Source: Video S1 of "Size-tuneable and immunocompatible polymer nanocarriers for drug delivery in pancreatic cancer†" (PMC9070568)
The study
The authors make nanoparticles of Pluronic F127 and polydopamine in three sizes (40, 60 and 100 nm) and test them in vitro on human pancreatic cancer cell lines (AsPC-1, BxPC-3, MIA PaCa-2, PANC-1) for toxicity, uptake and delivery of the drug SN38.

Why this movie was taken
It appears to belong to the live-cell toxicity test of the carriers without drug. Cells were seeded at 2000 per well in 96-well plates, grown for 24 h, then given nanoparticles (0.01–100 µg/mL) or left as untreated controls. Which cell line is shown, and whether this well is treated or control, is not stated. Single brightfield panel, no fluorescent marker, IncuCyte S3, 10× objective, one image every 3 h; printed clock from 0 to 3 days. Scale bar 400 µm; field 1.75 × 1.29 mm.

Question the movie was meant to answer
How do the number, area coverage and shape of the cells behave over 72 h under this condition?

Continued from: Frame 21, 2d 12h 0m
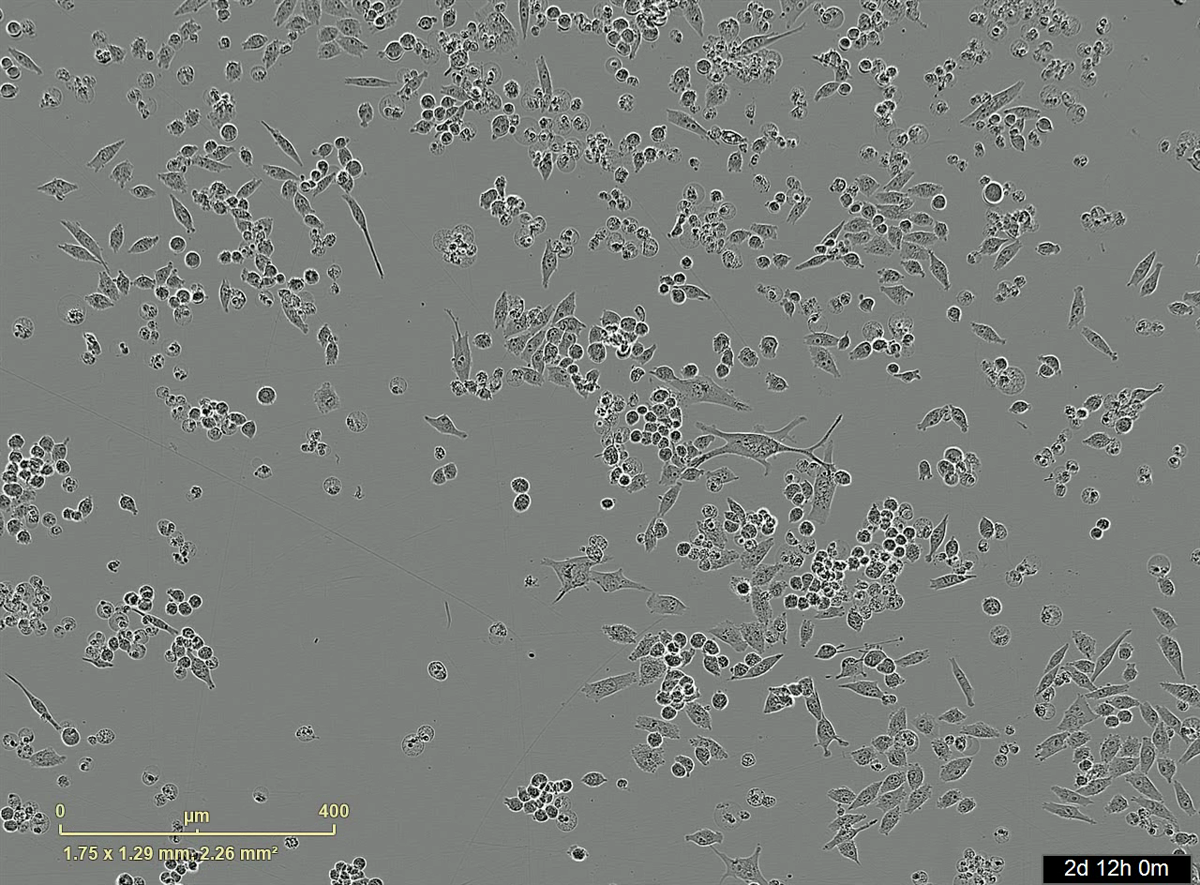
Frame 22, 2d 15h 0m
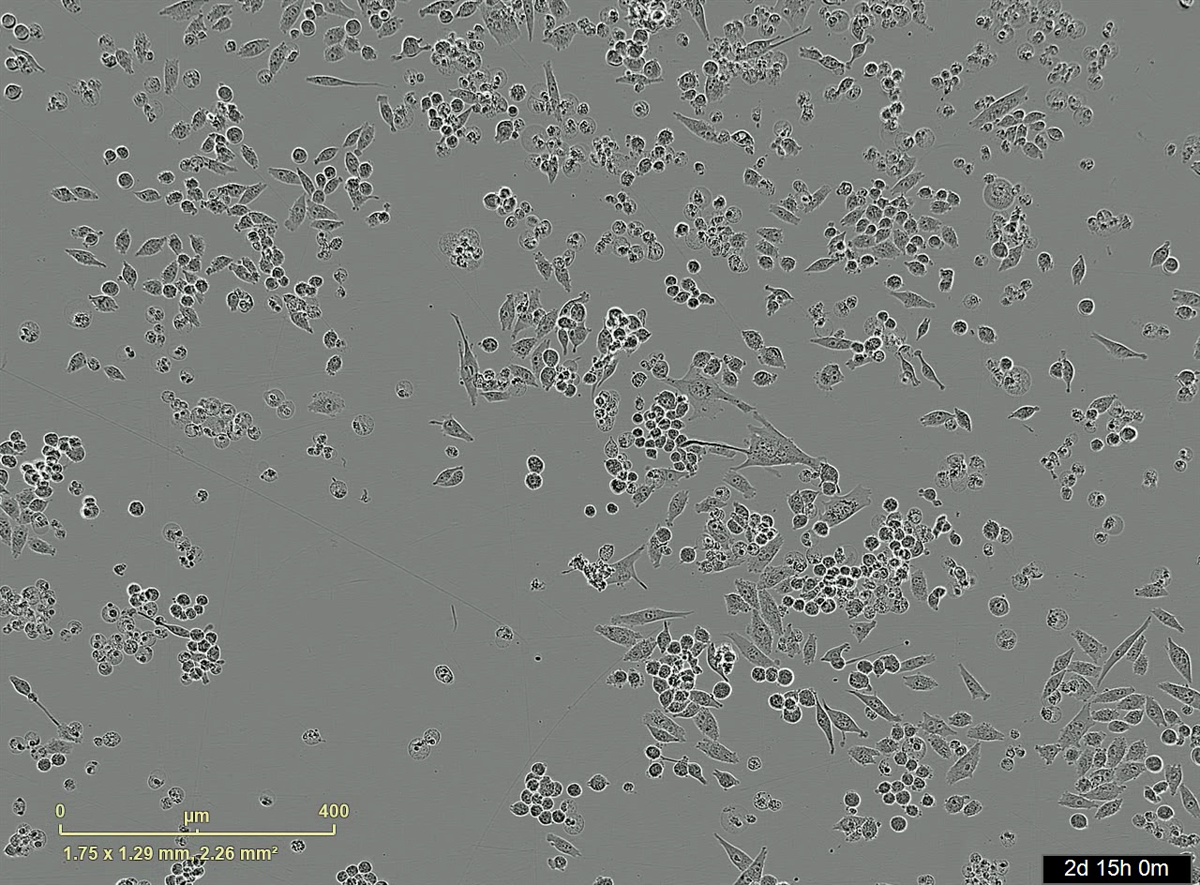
Lysis has swept through part of an isolated group at lower left: nearly all the cells in its outer half, bright and round 6 h ago, are now pale balloons around remnants, while its inner half stays compact. Neighbours are thus dying within hours of each other, probably because they share a trigger or harm one another.

Below the giant, one of the two broad cells that had met has contracted into a bright, knobbly heap, while its neighbour remains a spread triangle. Strong cortical contraction pushing out blebs would explain this. It accompanies apoptosis but also division, and one frame cannot decide. A similar heap appears in the round-cell cluster below them.

The giant has gathered its narrow arms into a compact triangle, with its body drawn away from the cluster and still tied to it by one thick process. Protrusion has restored contact with the neighbour above, while the right-hand partner has shortened into a broad, separate polygon.

Elsewhere at lower left, a spindle's body sits at its former thin tip with a tail behind, so processes can again be used as tracks; the left cluster's long tail has gone. Where the large sphere near the dense cluster had been, two flattened cells now lie side by side, so it probably divided.

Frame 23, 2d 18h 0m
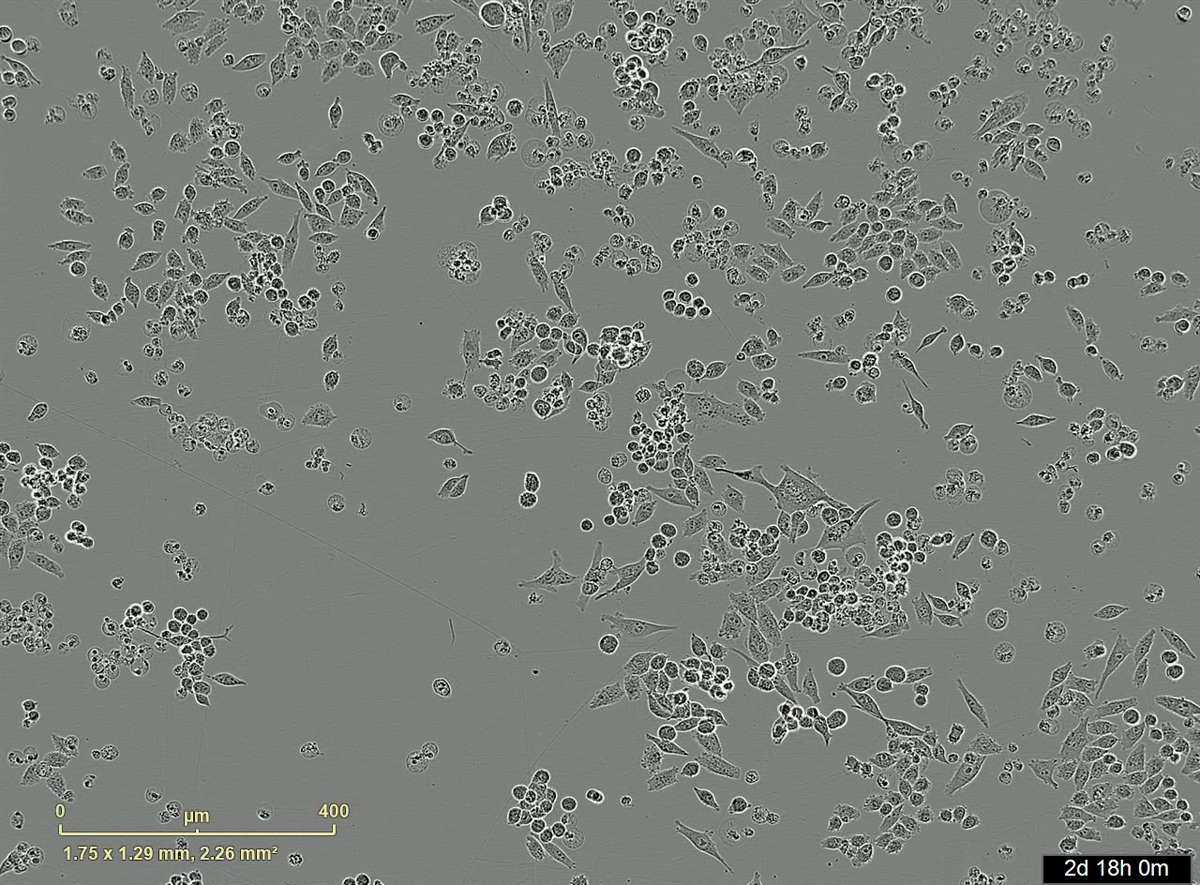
The giant cell has shifted its whole body. After allowing for field shift, it lies roughly 50–60 µm farther from the cluster, its thick tether has let go and shortened into a free arm, and the contact with the neighbour above is gone. Its rear adhesions probably failed as contraction pulled the body toward the anchors near its right-hand partner, which has sent out a long process of its own.

Below them, the bright, knobbly heap is replaced by two spread cells, a star and a tall, flattened cell with round remnants lying on it, where one broad cell had been. Reversible blebbing around a division is therefore likelier than apoptosis, although incoming cells could contribute. The second heap is no longer distinct among bright round cells.

Lysis still continues: a thin-walled balloon appears beside the upper neighbour, and the adjoining compact cells have become granular. At lower left, the ballooned half of the isolated group persists unchanged. The tailed spindle nearby is replaced by a tight knot of small round cells about where its tail had begun, so it probably rounded up or divided there.

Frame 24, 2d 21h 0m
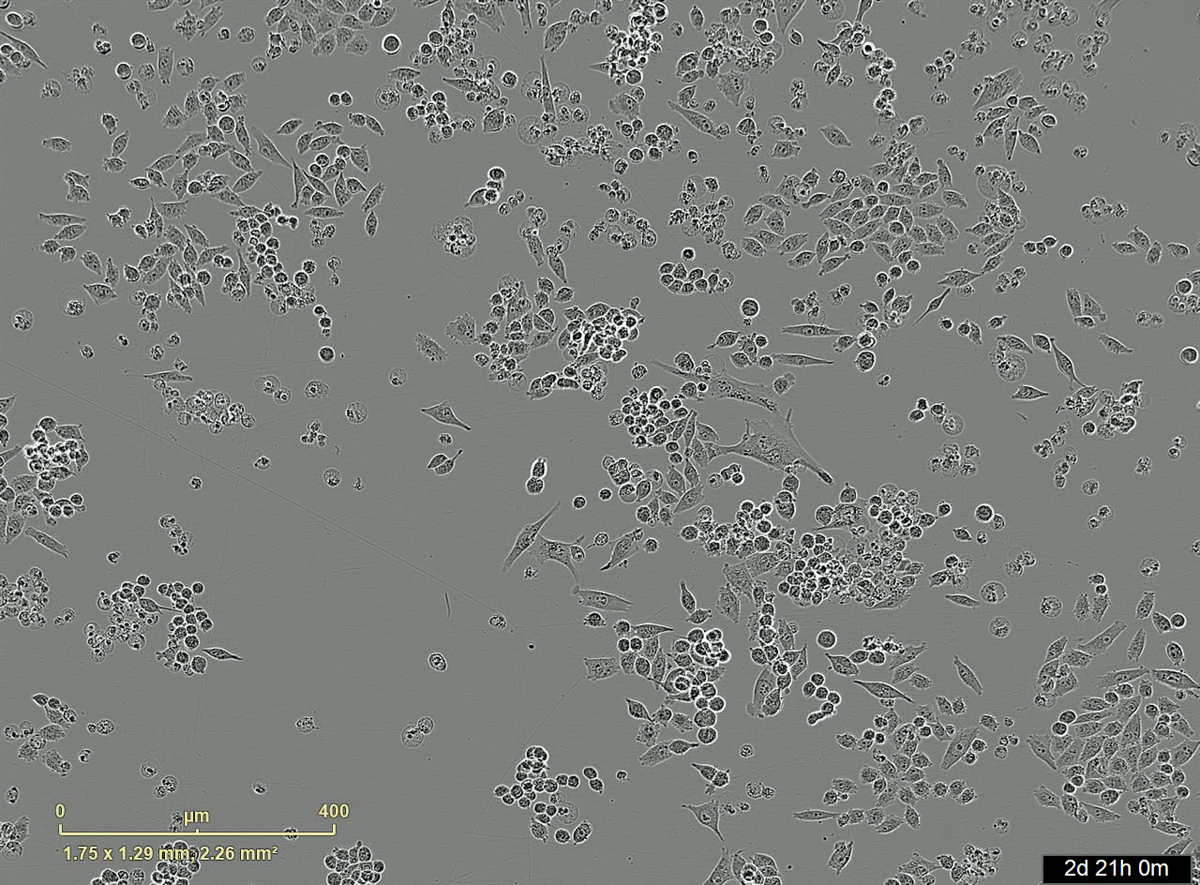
The giant cell has reversed again. Allowing for field shift, its body lies roughly 35–50 µm back toward the cluster, where its free arm has re-formed contact, and a thin sheet now rises into an upper arm beside the neighbour above. Its last shift was therefore not sustained travel: contraction probably pulls the body toward whichever anchor holds best, while protrusion rebuilds the rest. The right-hand partner has lost its long process and shrunk to a small granular cell. The upper neighbour has stretched into a two-ended form with a long process along the round-cell group.

Other cells keep changing shape. A spindle flattens above the giant, while near it a large round cell appears where spread cells sat, possibly entering mitosis. Below, spread cells give way to a chain of round ones, from rounding, division or both.

Lysis continues: the partner's dense neighbouring clusters contain more balloons and granular remnants, so death is spreading through a crowded group here as it did at lower left. The dead cell in the open lower field has not moved.

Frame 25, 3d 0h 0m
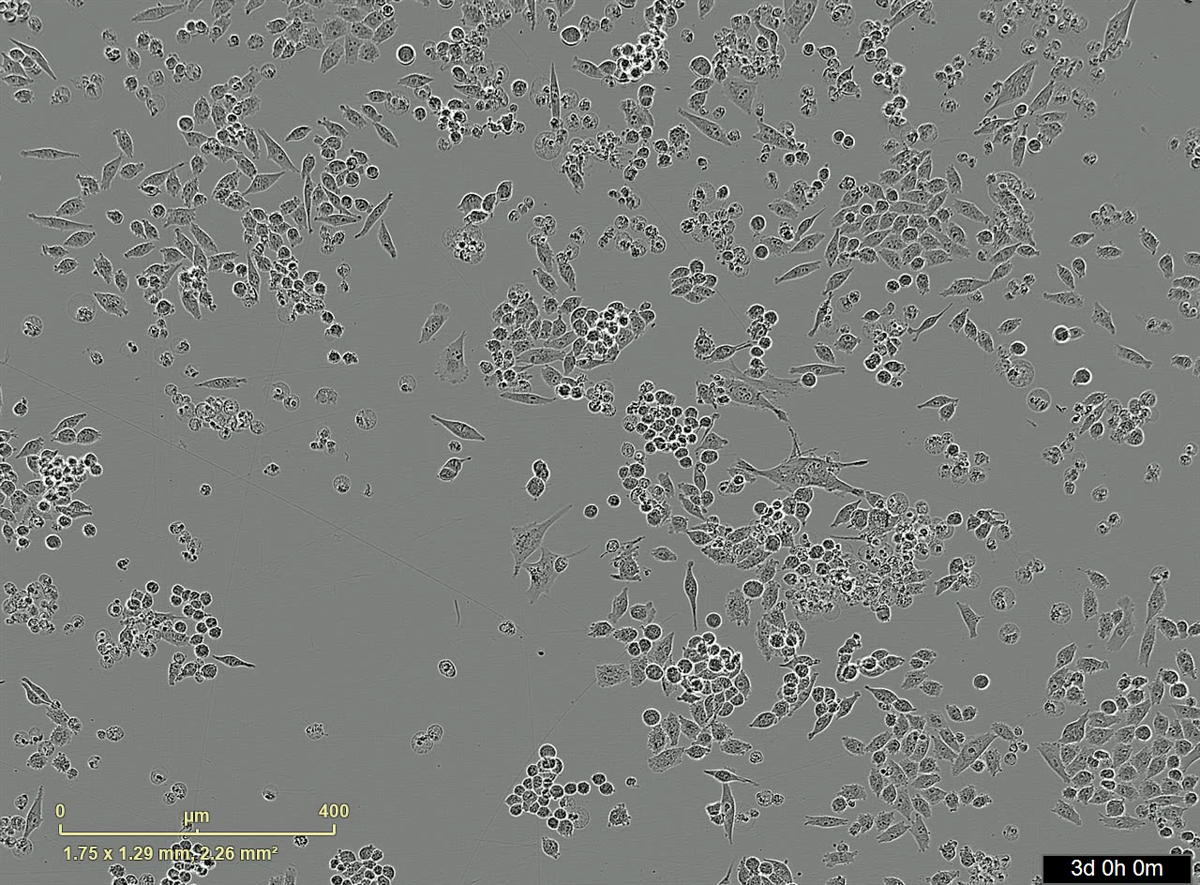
The giant cell has swung outward once more. After allowing for field shift, its body lies roughly 50 µm farther from the cluster, its cluster-side arm has lost contact, and two arms now point outward, one reaching the dense group below. The upper arm's tip has stayed nearly in place as the body passed it, so that adhesion probably held while contraction pulled the body toward newer anchors.

A large round cell above the giant is replaced by two touching cells, supporting mitosis. In the dense group below, several bright, compact cells have become granular remnants, with new thin-walled balloons, so lysis is spreading locally. The former spindle in the open lower field has been an immobile corpse for a full day, so remnants are cleared slowly, if at all, in this culture without phagocytes.

After three days the culture covers roughly a third of the surface, about four times its starting coverage, and its cells still spread, crawl and probably divide. Growth has therefore outpaced patchy death, although lingering remnants inflate coverage. Without a matched control, neither growth nor death can be assigned to the carriers.

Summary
These pancreatic cancer cells form an adherent culture in which spreading, crawling, rounding, division and patchy lytic death run side by side. At 0 h they are sparse and mostly round. By 9 h many have flattened into spindles or polygons, so adhesion and actin-driven protrusion work. From 3 h, scattered cells become pale, thin-walled balloons around shrunken remnants, probably through membrane failure and water entry; many persist in place for hours to days. A few dying cells instead shrink slowly where they rounded up. From about 12–18 h, enlarging groups and compact pairs suggest division. The clearest case is a polygon that rounds up with a metaphase-like bar at 2d 3h and is two cells by 2d 6h; likely cases also occur at 1d 12h, 1d 21h and 3d 0h, although three-hour sampling misses most mitoses. Cells also switch repeatedly between round and spread. A giant cell near the centre re-spreads and repolarises from about the end of the first day, its body swinging to and fro by about 50 µm per frame near the end, probably as contraction and adhesion compete. By 3d, dense groups of live-looking cells lie beside groups crowded with balloons and granular remnants. Growth has therefore outpaced loss overall.

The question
The movie answers this partly. The number of visible bodies rises about threefold, and coverage climbs steadily from about 8% to roughly a third, without reaching confluence or levelling off (compare 0d 0h, 1d 9h, 1d 21h, 2d 12h and 3d 0h). That is an apparent doubling every one and a half to two days. These bodies include dead remnants and crowded cells are hard to separate, so live-cell growth is uncertain. Shape shifts from mostly round to a persistent mixture of round, spindle, polygonal, ballooned and rare giant cells, with no culture-wide collapse. A sister movie from the same paper, with similar-looking cells and also unlabelled, shows nearly the same coverage curve and the same balloons. This condition therefore does not stand out, but neither well can be called the control. Nothing here tells us whether carriers helped, harmed or were even present: line, dose and matched control are missing. Exact live growth needs segmentation with a viability marker.

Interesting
Lytic death appears clustered, in the dense central group at 3d 0h and in an isolated lower-left group whose outer half ballooned between 2d 9h and 2d 15h. Dying cells may harm neighbours, or crowding or shared ancestry may predispose them. In other cells, ferroptosis makes membranes balloon and spreads through touching plasma membranes [PMC11947162]; nothing here shows that pathway. Clustering is fairly clear; the cause is not. Membrane-impermeant dye, caspase reporters and inhibitors of pyroptosis, necroptosis or ferroptosis, with matched controls, would help.

Local groups have different fates: lower-right and upper-right groups become crowded with spread cells by 3d 0h, while others stay round or fill with remnants. This could reflect heritable clone differences or local conditions. I am moderately sure of the pattern. Barcoding or nuclear-labelled lineage tracking, then replating, could separate these.

The giant cell repeatedly changes polarity but shows no obvious division during the followed interval. It may be a polyploid giant cancer cell, a class found in tumour cell lines and linked to therapy resistance [PMC10380821]. I am confident of the remodelling, not of ploidy. DNA and cell-cycle reporters would test ploidy; mild myosin or ROCK inhibition, imaged every few minutes, would test contraction's role.

